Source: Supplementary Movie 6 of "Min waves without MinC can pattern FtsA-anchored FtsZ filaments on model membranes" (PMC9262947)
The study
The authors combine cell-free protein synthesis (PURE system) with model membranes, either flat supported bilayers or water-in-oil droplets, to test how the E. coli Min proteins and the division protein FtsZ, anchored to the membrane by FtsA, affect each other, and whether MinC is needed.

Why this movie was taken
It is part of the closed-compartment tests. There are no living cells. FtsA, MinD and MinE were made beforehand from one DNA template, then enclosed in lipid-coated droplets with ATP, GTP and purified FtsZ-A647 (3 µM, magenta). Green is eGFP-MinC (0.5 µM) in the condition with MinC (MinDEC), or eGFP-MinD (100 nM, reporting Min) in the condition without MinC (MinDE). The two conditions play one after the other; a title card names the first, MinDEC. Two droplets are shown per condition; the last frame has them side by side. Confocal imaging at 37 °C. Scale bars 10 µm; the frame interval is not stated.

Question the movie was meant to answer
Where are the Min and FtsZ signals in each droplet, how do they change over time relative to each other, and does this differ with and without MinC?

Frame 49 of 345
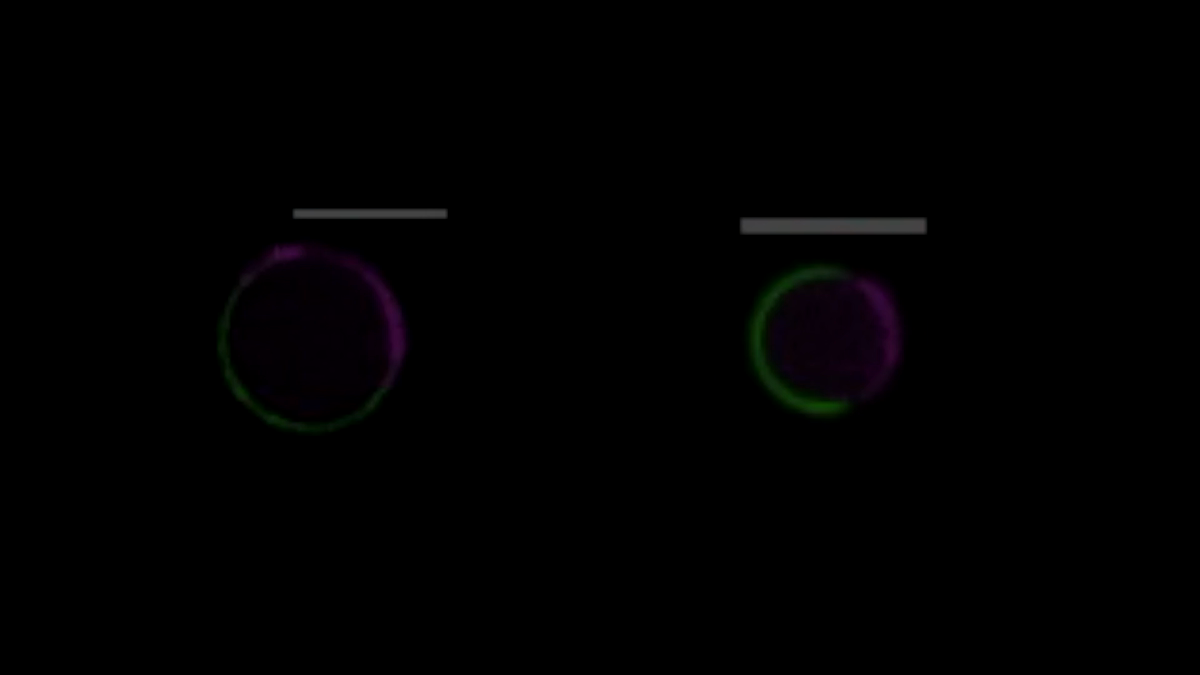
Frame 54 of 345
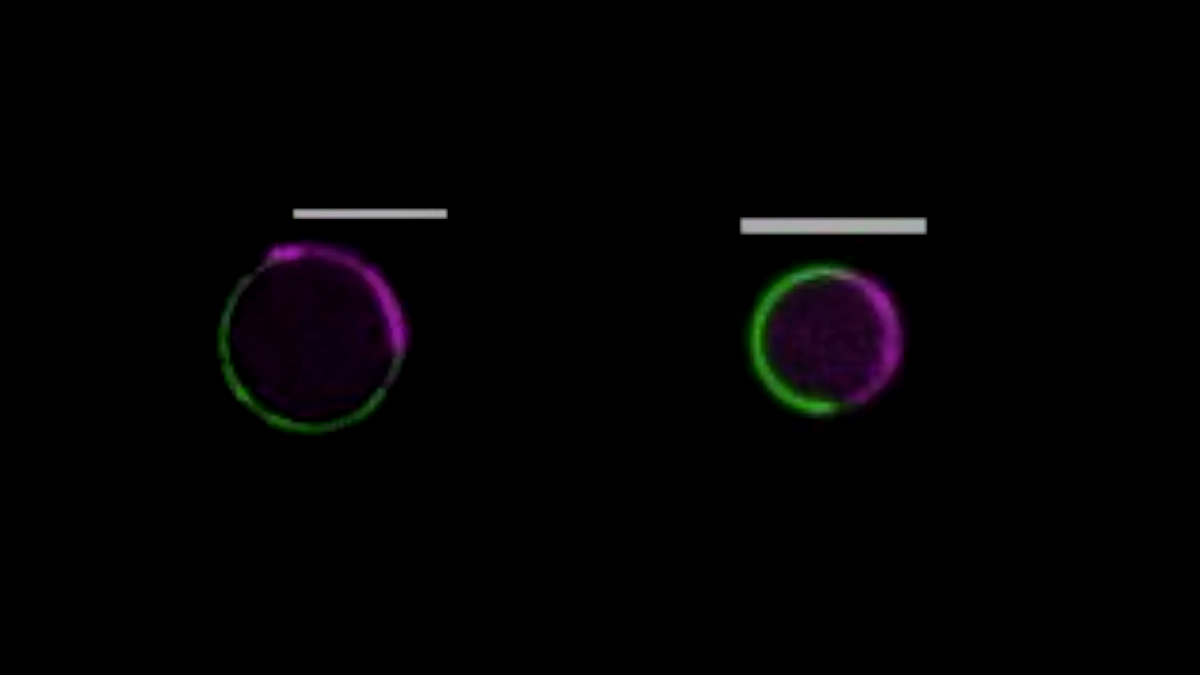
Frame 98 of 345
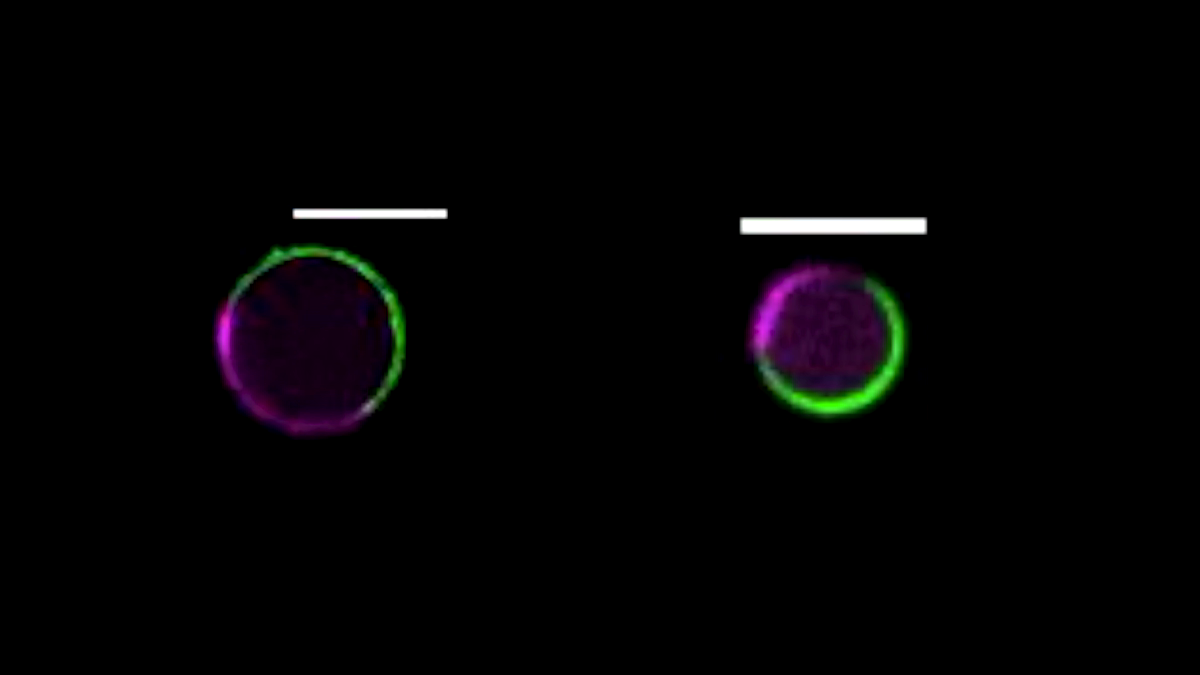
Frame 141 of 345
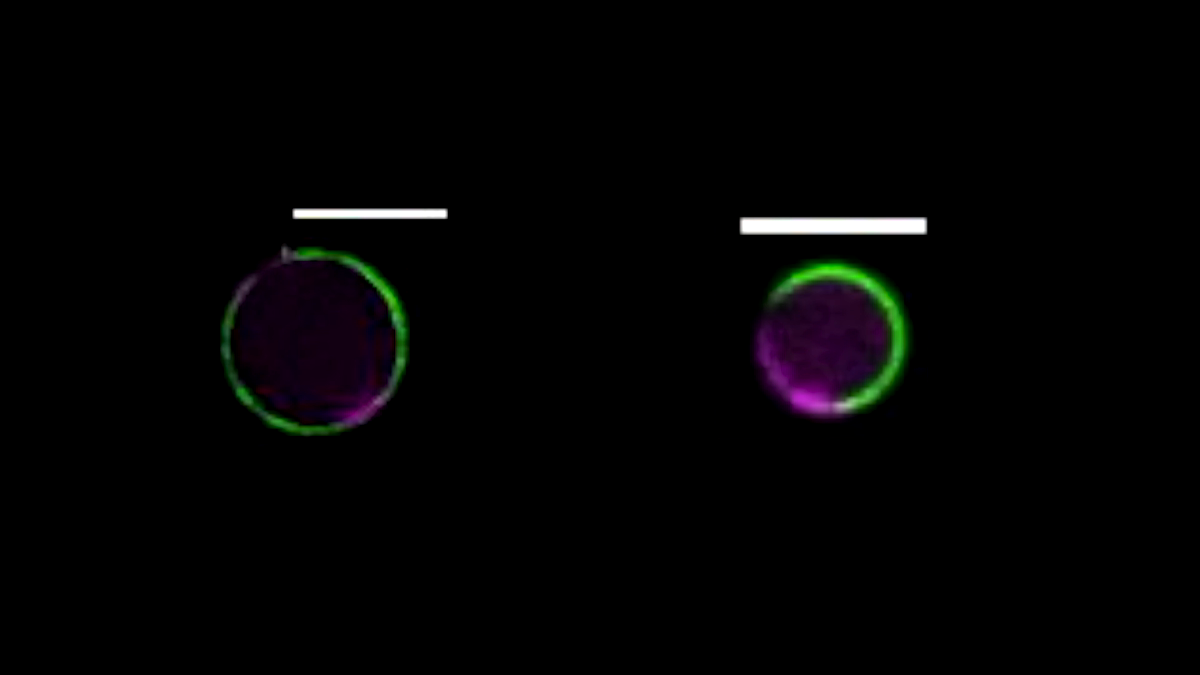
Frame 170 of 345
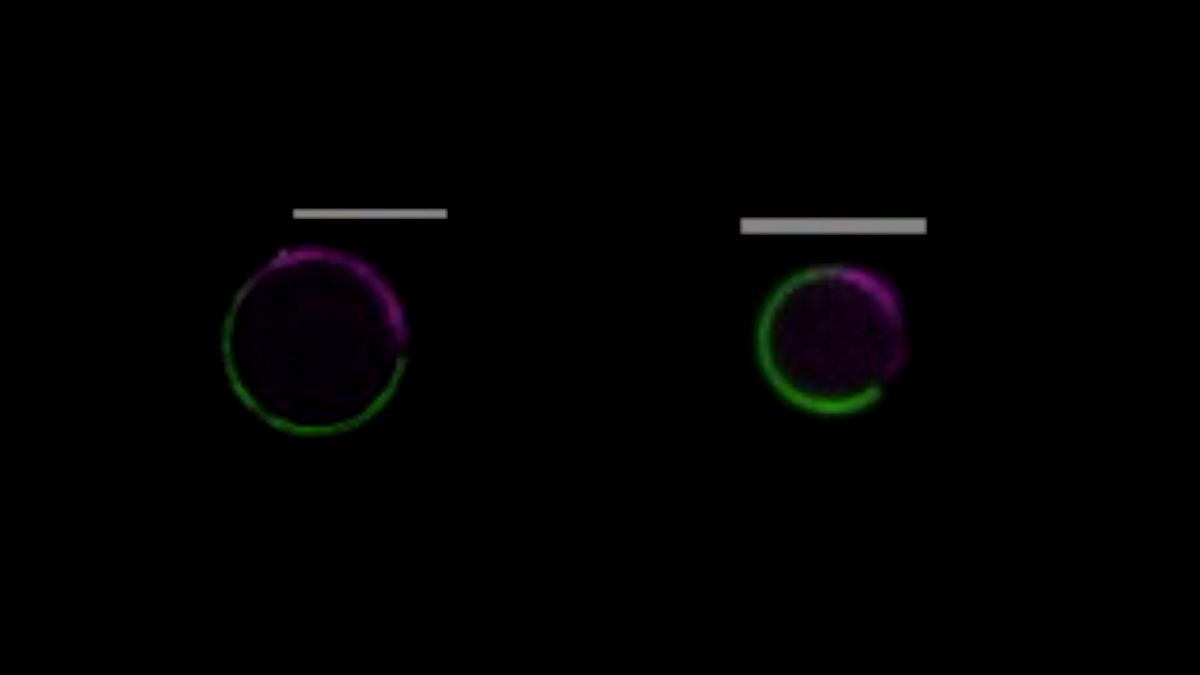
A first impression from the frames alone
The same droplet recording appears under both the MinDEC and MinDE labels. Seen: size, protrusion, FtsZ patches, Min arcs, the two near-losses of FtsZ and the final refilling match throughout with an offset of about 167 movie frames (49 with 216, 78 with 245, 98 with about 265, 172 with 339). Inference: independent droplets would not share a whole dynamic history and a structural blemish, so this is one recording used twice, probably an assembly error. It halves the independent evidence for one condition and leaves this droplet's Min reporter unknown.

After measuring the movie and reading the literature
One droplet recording shown under both conditions
The left-hand droplet film in the "with MinC" half of the movie is played again, slightly shrunk, in the "without MinC" half, in place of a different droplet that the paper's figure shows there.

Two things could not be tested: raw files were unavailable, so the true label and the cause stay inferred, and Fig. 4 could be compared only by eye.

Movie 6 is meant to show Min waves pushing FtsA-anchored FtsZ around the droplet wall with MinC (MinDEC) and without it (MinDE), two droplets each. The left droplet is the same recording in both halves, so the movie holds three distinct droplets, not four.

All 45 source frames compared pair at a constant offset of 167 file frames. After registration at scale 0.972, blemish, FtsZ patches, Min arcs and interior coincide. Slow patterns can resemble each other by chance, and raw image correlation was indeed blunt, with scattered best lags. I therefore compared step-to-step changes along the rim. These agree at r = 0.984 for FtsZ and 0.994 for Min, and fall to about 0.11 and -0.06 when shifted by one source frame. The five other panel pairs reach at most 0.144. Rim profiles match in 125 of 125 file frames, minimum r 0.990. Independent droplets, or two acquisitions of one, would not share these fluctuations. The panel was resized by about 3% with its scale bar.

The first reader's further inferences need trimming. The reporter is not simply unknown: Fig. 4b, labelled eGFP-MinC, shows this droplet and a kymograph of the same history. The supplement says the MinDE half corresponds to Fig. 4c. Its right droplet does; the second Fig. 4c droplet, with its own 600 s kymograph, is not in the movie. The simplest inference is that the MinDEC clip was inserted where the second MinDE clip belonged.

The loss of evidence is limited. Within Movie 6, MinDE has one distinct droplet instead of two. The paper also offers Fig. 4c, Fig. S7, MinDE droplets in Movies 5 and 7, eight measured droplets per condition and flat-membrane experiments; whether this droplet is among the eight is not stated. The droplet was not found again in Movie 7 (0 of 2 droplets) or Movie 5 (0 of 50 circles, highest r 0.271, against 0.93 for the known copy at that scale). Comparisons between conditions made from Movie 6 should leave out the left droplet of the second half.

The paper passages, supplements and peer-review passages read do not mention the reuse, and searches returned no correction. It fits the known class of simple duplication, most likely honest error: real, worth a correction, and not biology.

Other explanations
1. Two independent droplets: excluded. Matched step-change r 0.984/0.994; unrelated droplets reach at most 0.144 in this movie and 0.271 in Movie 5. Below 0.1%.
2. Same droplet acquired twice: excluded by shared frame-level residuals that vanish at one source frame's lag. Below 0.5%.
3. The recording is really MinDE, misplaced in the MinDEC half: requires Fig. 4b to be mislabelled too. Not testable without metadata; about 5%.
4. Deliberate reuse for lack of a second MinDE droplet: made unlikely by Fig. 4c bottom with its own kymograph, the Fig. S7b stills and the MinDE droplets in Movies 5 and 7. Intent is untestable; a few per cent.
5. Decoding artefact: unlikely, since the copy has another scale and position and the right panel changes. Below 1%.

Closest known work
PMC4941872 (opened): defines Category I "simple duplication", identical panels in one paper standing for different conditions, most likely honest error. Same kind. Differs: a movie panel rather than a still, slightly resized. What is left as new is only this instance.
PMC9262947 (source, opened): shows the droplet as MinDEC in Fig. 4b; does not report the reuse.
PMC12473347 and PMC12650721 (not opened; search openings): corrections for images duplicated or used by mistake in other papers.
PMC6823393 and PMC6158289 (not opened; search openings): related Min biology, no bearing on the reuse.

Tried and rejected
Raw whole-image correlation: too blunt, because thin rims suffer from sub-pixel resampling and Min patterns change slowly; its best lags scattered up to 5 source frames. Replaced by separately fitted rim kymographs and step-to-step changes.
Whole-field correlation for Movie 5 (0.095 at most between segments): blind to a droplet moved within the field; replaced by a per-circle test with a positive control.
Lumen green level as a reporter test: suggestive only.
Pixel comparison with Fig. 4: not possible, figure files are not in the sandbox.

